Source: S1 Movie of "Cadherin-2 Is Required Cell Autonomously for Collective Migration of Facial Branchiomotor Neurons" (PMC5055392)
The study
The authors study facial branchiomotor neurons (FBMNs), which are born in rhombomere 4 of the zebrafish hindbrain and migrate during development. They express a dominant-negative form of the cell adhesion molecule Cadherin-2 in cranial branchiomotor neurons and compare these embryos with wild type.

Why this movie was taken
It is the wild-type control, a live Tg(isl1:GFP) embryo without the dominant-negative transgene. GFP (green) labels cranial branchiomotor neurons, including FBMNs; surrounding tissue is unlabelled. The embryo was mounted in agarose and imaged at 28.5°C. Each frame is a maximum projection of z-slices, with 5 min between frames (13 frames, about 1 h). The paper gives the age as 18-22 hours post fertilization in the text but 20-24 in a figure legend. Single panel; no clock, scale bar or orientation label is visible. Drift was corrected by frame alignment, which probably explains the black strips at the image edges.

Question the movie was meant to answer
How do the cell bodies of individual FBMNs move over time in a wild-type embryo, in direction, path and speed?

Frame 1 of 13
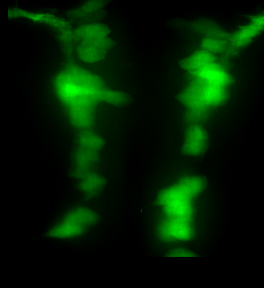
Facial branchiomotor neurons are born beside the floor plate in rhombomere 4. From other zebrafish work, their cell bodies then migrate tailward through rhombomere 5 into rhombomere 6, leaving their axons trailing back to the rhombomere 4 exit point. Planar cell polarity proteins such as Vangl2 and Prickle1, in the neurons and the surrounding neuroepithelium, are needed for this journey, and neurons also interact with those ahead of them. Cadherin-2 could help neurons grip each other or their neighbours, so this wild-type embryo supplies the normal direction, path and speed against which its disruption can be judged.

Migration already appears to be under way. Isl1:GFP neurons form two columns flanking the unlabelled midline, and a bundle of axons leaves each column laterally, probably as the facial nerve, which would place rhombomere 4 and the head end there. Neurons crowd just behind these exits, while others are strung out toward the presumed tail, singly or in small groups. The two sides are not matched: one has a compact caudal cluster, the other a looser chain. Several neurons are elongated or tapered, one reaching toward the midline, and a very fine process extends medially from the compact cluster. These shapes suggest active protrusion, but one frame cannot show movement, and overlapping cells merge in the projection.

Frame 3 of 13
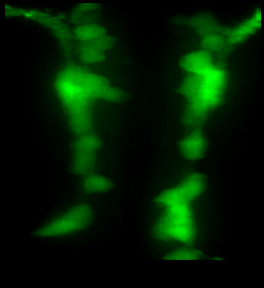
Over these 10 minutes the neurons remodel their shapes much more than they travel. Net tailward progress is small: the isolated neuron between the two groups on one side shifts by roughly a fifth of its length, while neurons near the axon exit stay almost in place, so residual drift alone is an unlikely cause. The tailward GFP-positive edge of both crowded groups also creeps along the route, perhaps as neurons begin to leave.

Protrusion does not simply point along the route. The most caudal neuron in the looser chain stretches laterally into a long taper while its rounded end follows only slightly, and its headward follower extends toward the midline, thinning its contact with the column. In the compact cluster, the fine medial process is replaced by a broader point. This probably reflects actin-driven probing of surrounding neuroepithelium, with traction converted only intermittently into cell-body movement. Neurons in this cluster remain in apparent contact, but the projection cannot establish adhesion.

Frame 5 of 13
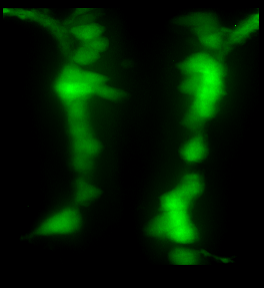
The chain's most caudal neuron now turns its earlier lateral probing into movement. Its rounded rear end draws outward by about a sixth of the cell's length while the tip of its broad taper hardly moves, and a fine process grows beyond the tip. This order, protrusion first and body later, suggests that the tip gained a foothold and actomyosin contraction pulled up the rear, though neither is labelled. Its headward follower moves more: the whole cell shifts outward and about a third of its length tailward, still carrying its medial point while a second taper points toward the leader. It nearly closes the gap to the leader and begins to part from the column it leaves. Medial protrusion therefore did not commit it to a medial path.

On the other side, the isolated neuron creeps tailward and becomes a teardrop tapering toward the head, probably a lagging rear. In the compact cluster, one neuron loses its medial point while its tailward neighbour extends another. Near the axon exit, a bright neuron or overlapping pair spreads tailward within a group whose tailward edge barely advances, so neurons are probably rearranging there rather than leaving together.

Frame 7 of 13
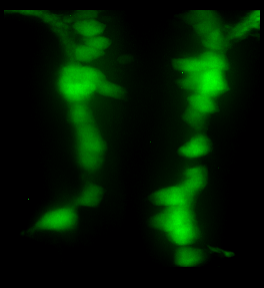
The neurons keep protruding mostly across the route rather than along it, and net tailward progress almost stalls. Most cells on both sides shift slightly headward together, which is probably residual drift, so only relative movements count. By that measure the chain's most caudal neuron still draws its rear outward toward a nearly stationary tip. Its headward follower first rounds up, then sends a short taper outward and tailward that meets or overlaps it. Contact guidance could explain this, but so could a shared substrate.

In the compact cluster, a neuron that had lost its medial point grows a fine spike that becomes a broad taper, while its tailward neighbour shortens slightly and a cleft deepens between them. The same cell can therefore probe repeatedly, and contacts within the cluster loosen locally. The isolated neuron swaps its headward taper for a medial one without advancing, so that taper was not simply a lagging rear. Beside it, the crowded group near the axon exit loosens into distinguishable neurons, supporting an overlapping pair earlier; its most headward neuron extends a blunt medial process.

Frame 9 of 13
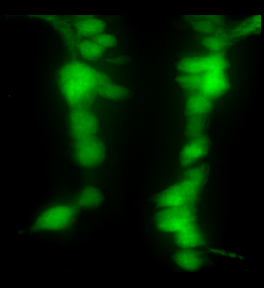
The isolated neuron now turns toward the route: its medial taper swings round to point obliquely tailward, and its front advances by roughly a quarter of its length while its rear hardly moves. This is extension more than displacement, but it almost closes the gap to the compact cluster. Behind it, a dim neuron elongates tailward and fills much of the other gap, so the column becomes nearly continuous. The neurons could be following one another by contact or sharing a guiding substrate.

In the compact cluster, one neuron withdraws its broad medial taper to a blunt edge as its headward neighbour becomes oblique; the cleft between them persists. A beaded process beside the cluster's caudal end becomes visible farther laterally, but faint beads already marked that track, so new growth is uncertain and its parent neuron unknown.

On the other side, a merged stretch resolves into two rounded neurons, and the chain's most caudal neuron edges outward. Near the axon exit, a very faint neuron close to the midline brightens by about half and sends a fine taper outward toward the column. Newly switched-on isl1:GFP in a young neuron starting to move would explain this, though entry into the imaged depth could too.

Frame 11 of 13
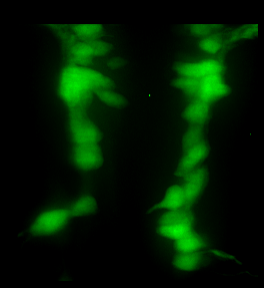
Tailward movement picks up modestly in individual neurons, beyond the small shift shared by the whole field. In the chain, the second-to-last neuron moves tailward and outward faster than the leader, pulling away from the pair behind while staying tapered against it. That fits following by contact or along a shared substrate. The pair behind also tightens as its headward member advances, leaving a narrow extension back toward the crowded group.

On the other side, the isolated neuron extends an oblique tailward tip while the dim neuron behind closes up on it. The compact cluster's broad oblique wedge resolves into two neurons: one elongated along the route, the other a teardrop. The teardrop's broad taper collapses into a fine, curved process pointing medially and tailward. This probably reflects retraction of most of the protrusion around one remaining attachment, although its body has not yet followed.

Near the axon exit, neurons still extend medially with little net travel.

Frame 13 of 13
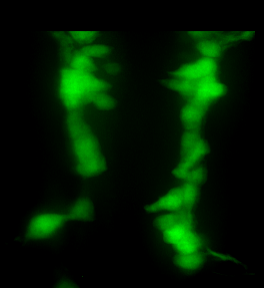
The teardrop neuron in the compact cluster now begins to follow its own process: the fine extension thickens while its tip stays nearly in place, and the body stretches into it as a broad wedge. That strengthens the case for an anchored tip, with contractile or cytoplasmic flow bringing the body forward. Its elongated neighbour moves tailward, or resolves into two overlapping neurons. A bright neuron farther tailward in the cluster loses its medial point and closes up on the nearly stationary caudal cells.

On the other side, the pair behind the chain's gap advances tailward, merging in outline and narrowing the gap. The leader edges outward, its link to the follower thinning.

Near the axon exit, two neurons sharpen medial protrusions, whereas one opposite shortens back toward its group and a rounded neuron moves tailward against the crowd.

Over the hour, wild-type migration appears slow, intermittent and individually variable: neurons repeatedly probe sideways, yet several still gain ground tailward. Contacts change continually, but Cadherin-2's role is not shown.

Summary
Facial branchiomotor neurons travel from rhombomere 4 toward the tail; other work shows that this needs planar cell polarity signalling (PMC4798406). Here migration is already under way at 0 min, with isl1:GFP neurons in two columns behind lateral axon bundles, probably the facial nerves. The neurons advance by repeated probing and intermittent body movement. By 20 min the chain's leader has extended a fine lateral process, and by 60 min its body has followed toward the nearly stationary tip. The leader's follower makes its largest tailward step between 10 and 20 min and joins the leader, leaving a gap behind it that widens until about 50 min. Most other protrusions point medially or obliquely and often retract, with little travel at 30 min. From 40 to 60 min, an isolated neuron extends obliquely tailward and a neuron behind closes up, making that column nearly continuous. At 50–60 min a teardrop neuron in the compact cluster spreads into its own process. Anchored tips and actomyosin contraction could explain these sequences, but neither is labelled.

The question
The movie answers this partly. Direction is tailward overall, clearest in the leader's follower, which moves about one cell length tailward and slightly outward (frames 1–13). The leader moves a similar distance but almost entirely laterally. The isolated neuron's body gains about a third of a length, nearly all in the first 20 min; later it mainly extends. The compact cluster's caudal end gains roughly a third to half a cell length and closes on the terminal neuron, which barely travels, like most neurons near the axon exit. Paths are indirect and speed is uneven: early steps (frames 1–5), a pause (5–7), then modest advances (9–13). If a cell body is roughly 7–10 µm, the fastest neurons average about 7–10 µm/h; no scale bar confirms this. Published wild-type averages are 0.11–0.21 µm/min, or about 7–13 µm/h, faster along the basement membrane in rhombomere 5 (PMC2857861). Overlap in projection, residual drift and the short recording limit tracking, and Cadherin-2's role requires the mutant-form comparison.

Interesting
1. A neuron between the midline and the crowded group is barely detectable at 0 min, brightens about threefold, sends a taper toward the column at 40 min and shifts outward by about half a cell length by 60 min. Its neighbours do not brighten this way. It could be newly differentiated and joining the column, or entering the imaged depth. Moderate confidence. Test: image deeper stacks from earlier, with a progenitor or birth-date label.

2. A beaded process beside the most caudal neurons is present as soon as its site enters the imaged field (5–10 min) and persists, unlike the transient medial protrusions; a fainter thread runs laterally beyond the terminal neuron from about 45 min. Both could be axons, perhaps from more caudal branchiomotor neurons rather than FBMNs, and any growth is uncertain because the field edge moves and faint beads come and go. Low confidence about their parents. Test: mosaic labelling or photoconversion of single neurons, with rhombomere markers.

3. The leader and follower stay linked by a thin taper as a gap opens behind them, while the opposite column closes its gaps. Contact might transmit traction or guidance within small groups, though a shared substrate fits too; earlier axons are thought to serve as a scaffold for later neurons (PMC2857861). Low-to-moderate confidence. Test: ablate the leader or cut the link, and image membranes and Cadherin-2 in many embryos.

